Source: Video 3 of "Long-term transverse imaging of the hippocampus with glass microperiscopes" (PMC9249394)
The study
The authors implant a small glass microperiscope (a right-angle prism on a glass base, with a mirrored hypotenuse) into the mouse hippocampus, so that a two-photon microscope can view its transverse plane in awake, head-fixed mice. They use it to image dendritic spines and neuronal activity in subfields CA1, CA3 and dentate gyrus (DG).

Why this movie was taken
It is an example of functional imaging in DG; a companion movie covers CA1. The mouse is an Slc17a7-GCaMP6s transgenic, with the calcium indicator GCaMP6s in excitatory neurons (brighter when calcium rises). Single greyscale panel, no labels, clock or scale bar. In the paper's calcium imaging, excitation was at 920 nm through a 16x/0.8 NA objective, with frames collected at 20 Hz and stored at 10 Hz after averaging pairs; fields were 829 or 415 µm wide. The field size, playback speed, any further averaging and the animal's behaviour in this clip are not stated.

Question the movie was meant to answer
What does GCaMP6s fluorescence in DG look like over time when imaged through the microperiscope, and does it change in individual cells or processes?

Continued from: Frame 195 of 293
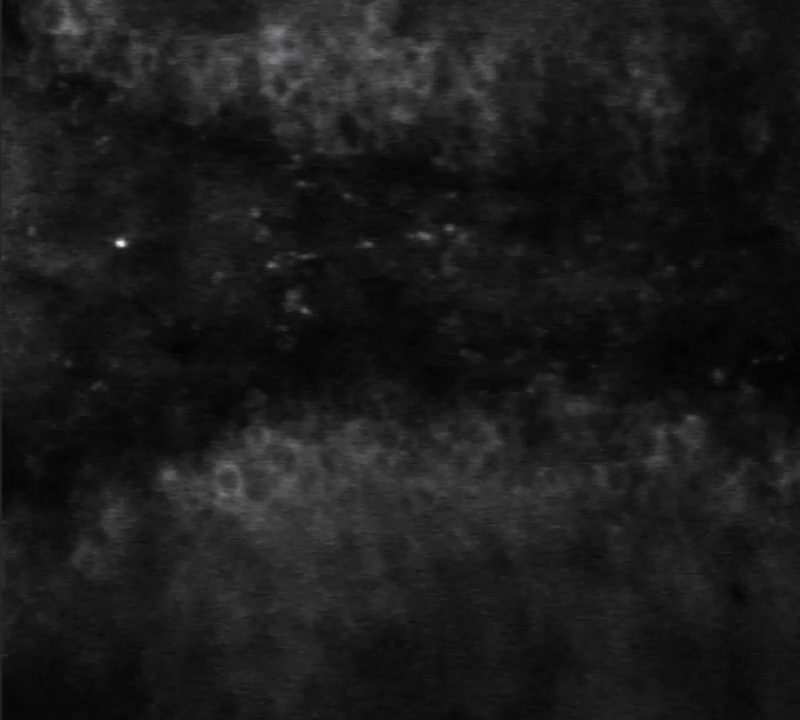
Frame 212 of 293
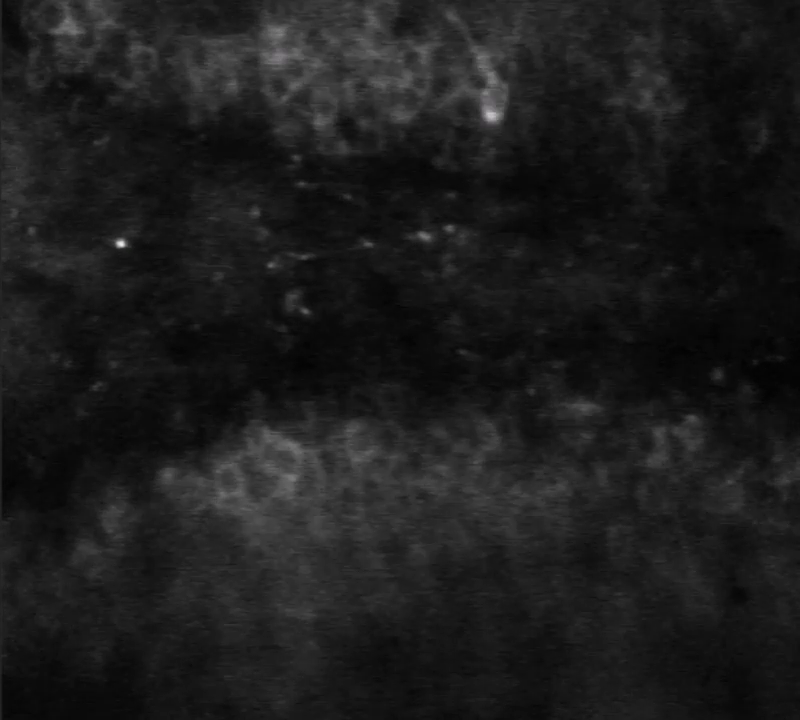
One granule cell at the hilar edge of the upper blade gives one of the clearest bursts in the recording so far. Its hilar pole is modestly raised from frames 201 to 206 and dims by frame 209. From frame 211 its whole soma brightens, and by frame 212 a dendrite is lit across the cell layer toward the molecular layer. The soma and the dendrite's course match those seen at frames 59 to 63, so this is probably the same cell bursting again. A few spikes followed by a stronger burst would fit, with back-propagating spikes or synaptic input adding dendritic calcium. Hilar spots keep their focus, so motion is an unlikely cause, and the dendrite's course supports my layer assignment.

Two other cells appear more briefly. An upper-blade rim brightens at frames 197 to 200, in the cell that also rose around frame 192. A soma just inside the hilus about triples its signal by frame 206 and is nearly back to baseline by frame 209, with stable focus around it. It could be a mossy cell or a displaced granule cell.

In the lower blade, the larger ring brightens by about a third from frame 210 to 212. Its smaller neighbour softens, which allows some depth shift, but the steady hilus makes a small calcium rise in the larger cell at least as likely. Firing remains sparse.

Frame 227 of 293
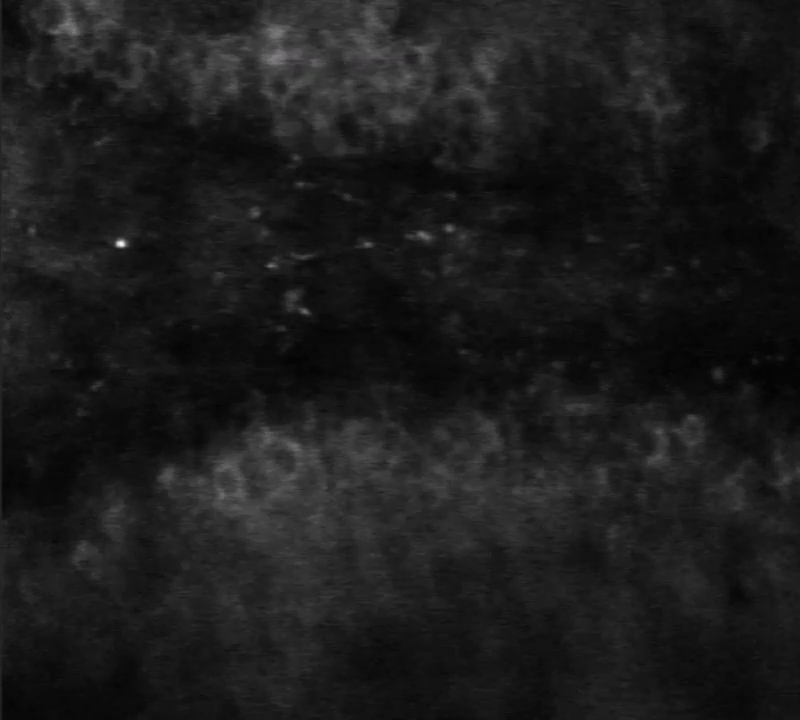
The granule cell that burst at frame 212 peaks at frame 213 and then clears its calcium, dendrite first. By frame 214 the dendrite has lost about three quarters of its rise while the hilar pole of the soma keeps more than half. By frame 215 the dendrite is nearly back to baseline; the pole stays modestly bright, flickers up slightly around frame 219 and is lost among its neighbours by frame 227. A thin dendrite's high surface-to-volume ratio would speed extrusion; the pole may also hold more labelled cytoplasm beside the nucleus. Hilar spots and processes hold steady throughout, so this is decay rather than loss of focus. A drop this large within a few frames again suggests that the clip is averaged or sped up.

Other granule cells then respond in turn. One at the hilar edge of the lower blade brightens at frames 216 to 219. In the upper blade, a cell's cytoplasm brightens as a ring around a dark nucleus at frames 221 to 223 and is back near baseline by frame 225, while adjacent cells barely change. Short bursts in single cells explain both.

An elongated patch at the lower blade's hilar edge dims gradually, but its larger ring-shaped cell softens too, so slight depth drift there is possible.

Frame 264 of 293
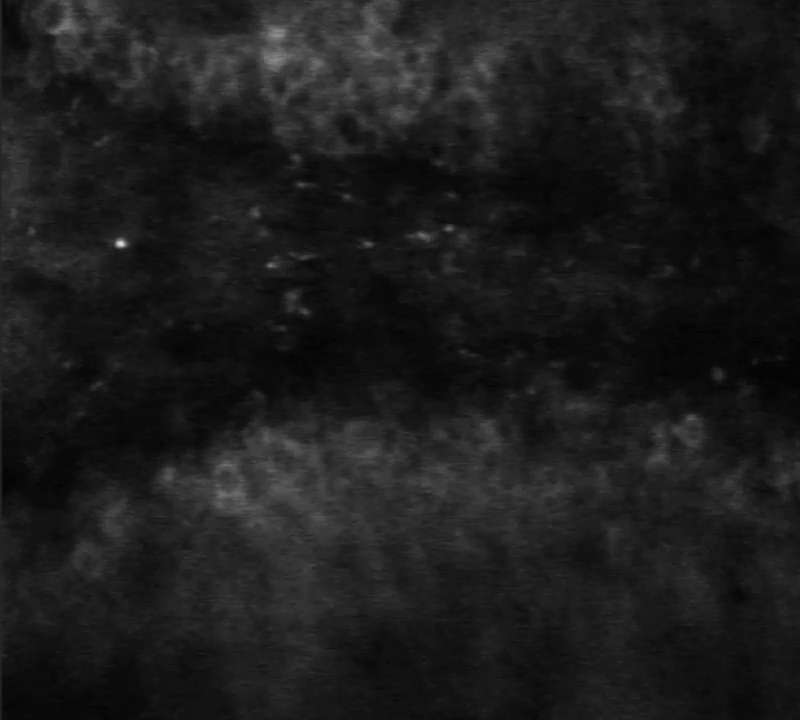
Individual granule cells keep firing briefly at scattered sites, with no shared calcium rise in either blade. The deep upper-blade pair that rose around frame 168 gives its strongest response at frames 241 to 243, about half above baseline and gone by frame 245. At frames 245 to 248 another upper-blade cell follows, its cytoplasm brightening together with a thin process that runs along the molecular-layer side of the blade. A smaller rise appears in the lower blade, far from the ring-shaped cells, at frames 231 to 233. Hilar spots keep their focus at these moments, so short bursts opening voltage-gated calcium channels explain them better than motion. The return of the same deep pair suggests that a few cells are recruited repeatedly while most neighbours stay quiet.

Slight tissue movement probably explains slower changes. In the lower blade, the larger ring-shaped cell softens by frame 245, partly regains its nuclear border and is nearly lost at frame 264, while its smaller neighbour stays visible. A falling calcium level would dim the larger cell without erasing its dark nucleus. The smaller ring changes too little by frame 264 to count as a calcium rise.

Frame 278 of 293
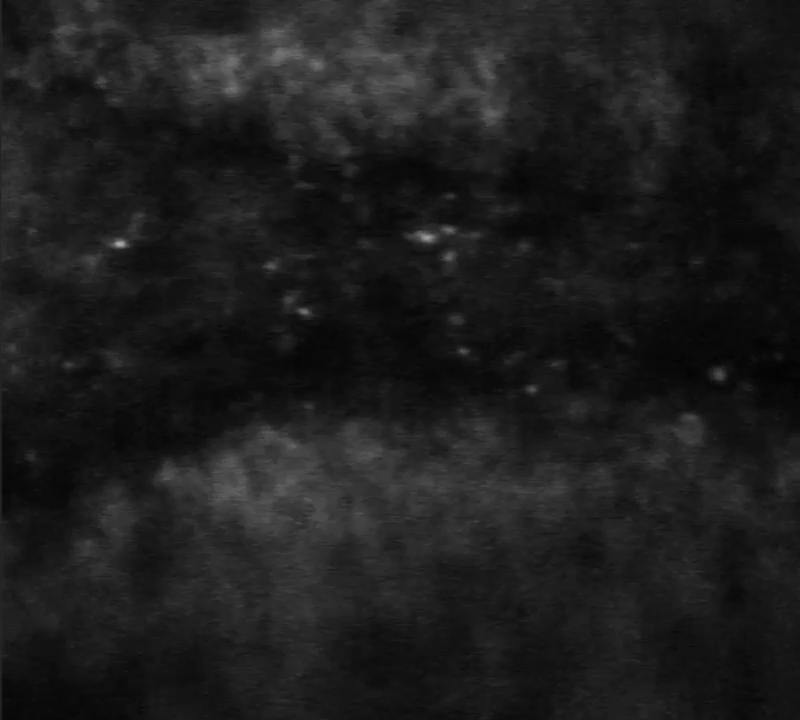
One granule cell at the hilar edge of the upper blade probably had a small calcium rise before tissue motion interrupted the view. Its compact hilar pole brightens from frame 270, stands out by frame 273 and persists through frame 277, and the pale disc beside it from about frame 271 fits the rest of the same soma. This is the cell that burst at frame 213, and no long dendrite lights up this time, so the firing was probably weaker. A second soma at the hilar edge brightens slightly around frame 273. Nearby rims and hilar spots hold their focus to frame 276, which favours brief firing in individual cells.

The smaller ring in the lower blade stays near the level it had at frame 264.

By frame 278 the plane has jumped: rims blur in both blades, several fine hilar beads fade, and others brighten or appear. Synchronous bouton activity would not erase the granule cells' nuclear borders. A newly bright patch in the upper blade lies where one appeared during the displacement at frame 174, so depth probably explains it. The brightest hilar spot dims and flattens beside a faint process, so its earlier steadiness partly reflected stable focus and is weaker evidence for autofluorescence.

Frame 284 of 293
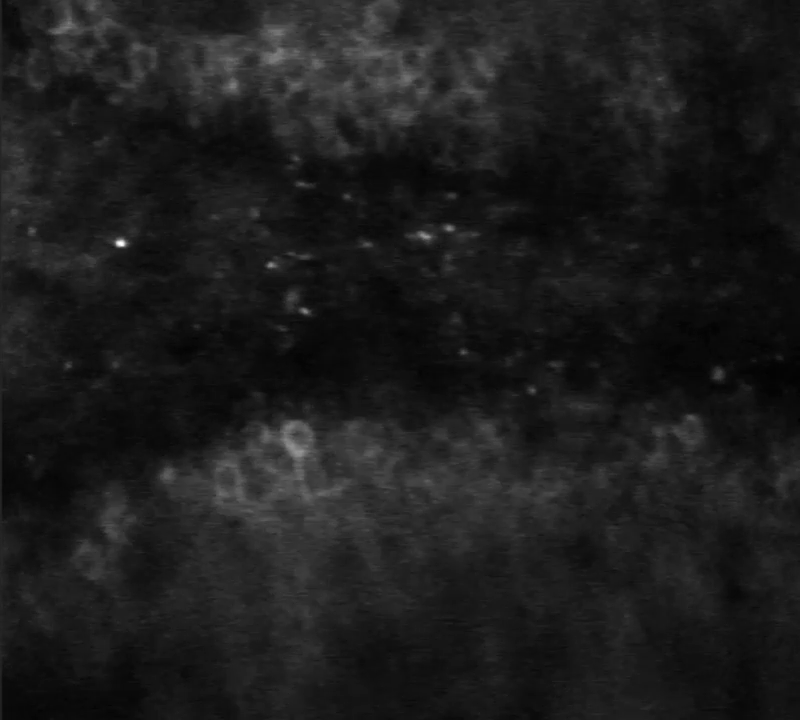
A granule cell at the hilar edge of the lower blade most likely fires a burst while the tissue is moving back. One side of its cytoplasmic rim appears at frame 282, a full ring around its nucleus at frame 283, and by frame 284 a dendrite is clear, crossing the cell layer toward the molecular layer and apparently giving off a side branch. The soma's signal about doubles over those frames, far more than its neighbours'. The tissue passed through similar depths around frames 174 to 185 without such a cell appearing, so calcium entry explains it better than focus alone. Back-propagating spikes or synaptic input could raise calcium in the dendrite. Motion may still have helped bring the cell into view, and decay at stable focus would settle this.

Rims sharpen in both blades over the same frames, while round hilar spots fade and finer neurites emerge, so the plane is returning from its displacement, which was largest around frame 279.

The upper-blade patch that was new at frame 278 fades as rims return, favouring depth over firing. The brightest hilar spot regains its compact shape as the adjoining process disappears, so they probably lie at different depths, again favouring chance overlap.

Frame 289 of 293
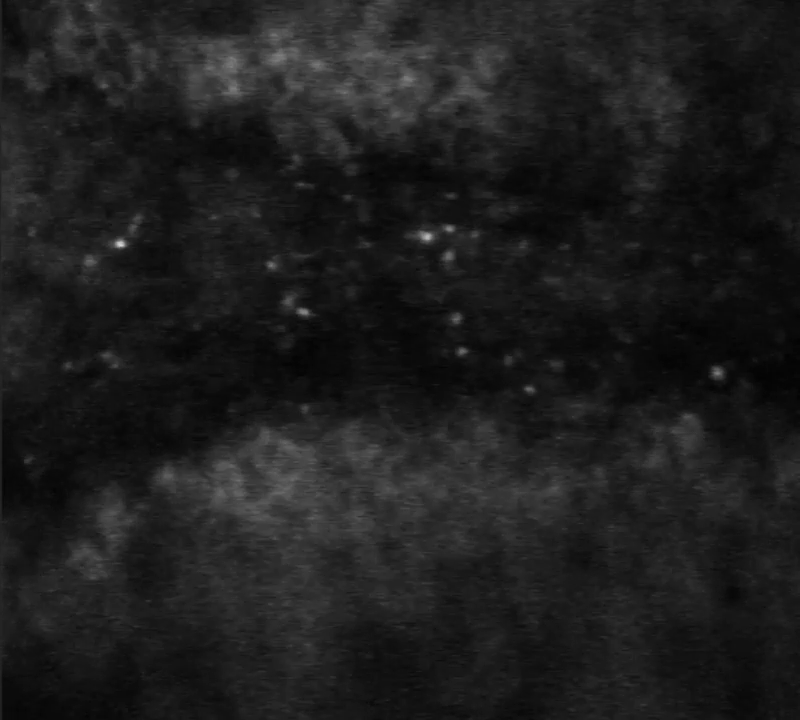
The granule cell at the hilar edge of the lower blade clears the calcium from its burst. At frame 285 its soma, dendrite and side branch have each lost about a third of their rise; by frame 286 roughly a quarter remains and the soma is barely distinguishable, and by frame 287 both are close to baseline. The soma and dendrite fade together here, so the dendrite-first clearance seen after frame 213 is not a general rule. The smaller ring beside it, the upper-blade rims and the hilar spots hold similar focus through frame 287. That is the decay at stable focus that a burst predicts, although a slight shift could have sped the loss.

The plane then moves again. From frame 288 to 289 rims blur in both blades while round hilar spots brighten together, much as at frame 278, so this is not shared bouton activity. The process flanking the brightest hilar spot returns as that spot dims, again suggesting that they lie at different depths.

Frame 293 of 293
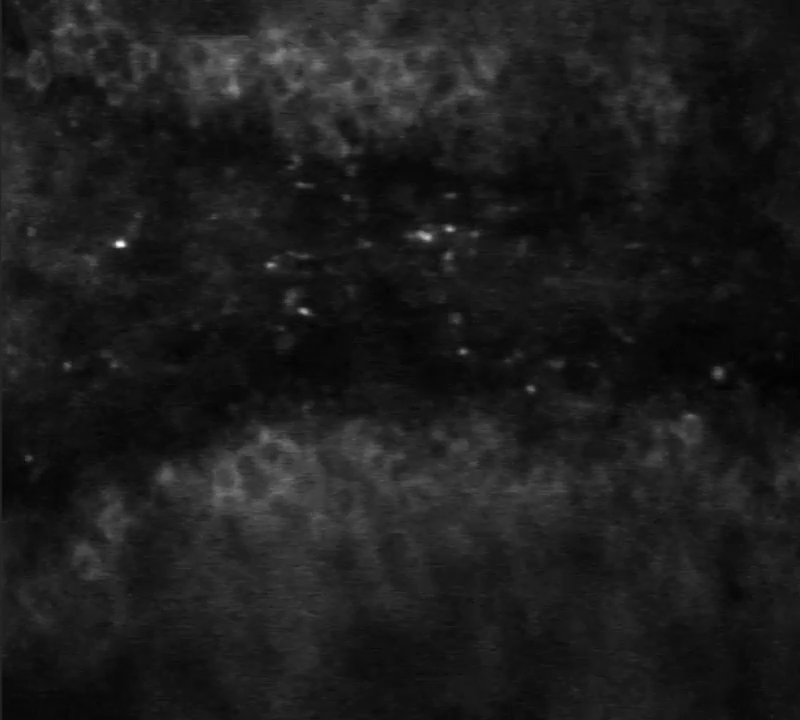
The granule cells end the recording without a clear new burst, as the tissue starts back toward its usual imaging depth. Both blades stay blurred through frame 291, then cytoplasmic rims sharpen around dark nuclei from frame 292, including the ring-shaped cells and the cluster at one end of the upper blade. Many cells regain their nuclear borders together without a blade-wide rise in signal, so shared calcium entry is unlikely. The round hilar spots that mark the displaced depth begin to dim but are still brighter than usual, so the return is incomplete. The brightest spot becomes compact as its flanking process fades. This repeats the earlier pattern and again suggests different depths, though not what the spot is.

Across the movie, GCaMP6s does change in individual granule cells, most convincingly where a soma and its dendrite rise together, around frames 32, 61, 190, 213 and 284, and in the large rise of one soma at frame 56. Those scattered bursts, some repeated in the same cell, fit sparse firing in a mostly quiet population, perhaps enforced by inhibition that this indicator does not show. Many weaker flickers remain inseparable from motion.

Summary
The dentate gyrus receives entorhinal input on granule cell dendrites and sends output through mossy fibres across the hilus to CA3. From other work, its activity is sparse: in awake mice, about 4% of labelled cells were active over nine minutes (PMC11289285). Here GCaMP6s reports calcium in excitatory cells of two presumed granule cell blades flanking the presumed hilus.

Most cells stayed near baseline, and neither blade showed a shared burst. Single cells rose and fell within about five frames, at scattered sites throughout the movie. One upper-blade soma more than doubled its signal at frame 56. Somata lit up with their dendrites around frames 32, 61, 190 and 213 in the upper blade and 284 in the lower. Several sites responded repeatedly. Bursts, with back-propagating spikes or synaptic input reaching the dendrites, could produce these events.

The brain also moved. The view was displaced around frames 141, 175, 279 and 290, when a shared set of hilar spots brightened and rims blurred or changed. Such shifts explain many changes in rims, spots and thin processes. The clip is probably two excerpts joined between frames 147 and 148.

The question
Yes: individual cells and their dendrites change. GCaMP6s in DG looks like a dim, mostly steady population with scattered, brief rises in single cells. The best evidence is frames 54–65 and 211–215, where somata, and at frames 61 and 213 also a dendrite, brighten and fade while hilar spots stay in focus; frames 30–33, 183–192, 221–224 and 241–248 add further cells. The response at frames 282–286 overlaps a depth shift at its onset but decays at stable focus. Hilar spots and thin hilar neurites mostly followed focus, and many weaker flickers cannot be separated from motion. The unstated frame timing, probable smoothing over time and the join prevent measuring event duration or rate.

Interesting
1. A few sites respond repeatedly: one upper-blade cell at the hilar edge (frames 24, 61 and 213), a deeper upper-blade site (127, 142, 168 and 242), an elongated cell (157 and 190) and a lower-blade site (16 and 96). Some cells may be more excitable, as immature adult-born granule cells are (PMC11289285), or may share an input. Confidence is moderate for the repeats, low for the cause. Birth-dating cells with a retroviral red label and comparing event rates after motion correction would test this.

2. The dendrite faded before the soma after frames 32 and 213, but not after frames 61 or 284. Faster extrusion from thin dendrites is plausible, but weak signal, slight motion or a different input to the dendrite could change the order. Confidence is low. Fast imaging with a calcium-independent red label would test it.

3. A soma just inside the hilus tripled its signal at frame 206 and had nearly returned to baseline by 209, at stable focus. It could be a mossy cell, which excites granule cells, or a displaced granule cell. Confidence is good for the event, low for the identity. Mossy-cell-specific labelling, or post hoc staining for calretinin and Prox1, could identify it; longer recording could test whether it leads granule cell bursts.

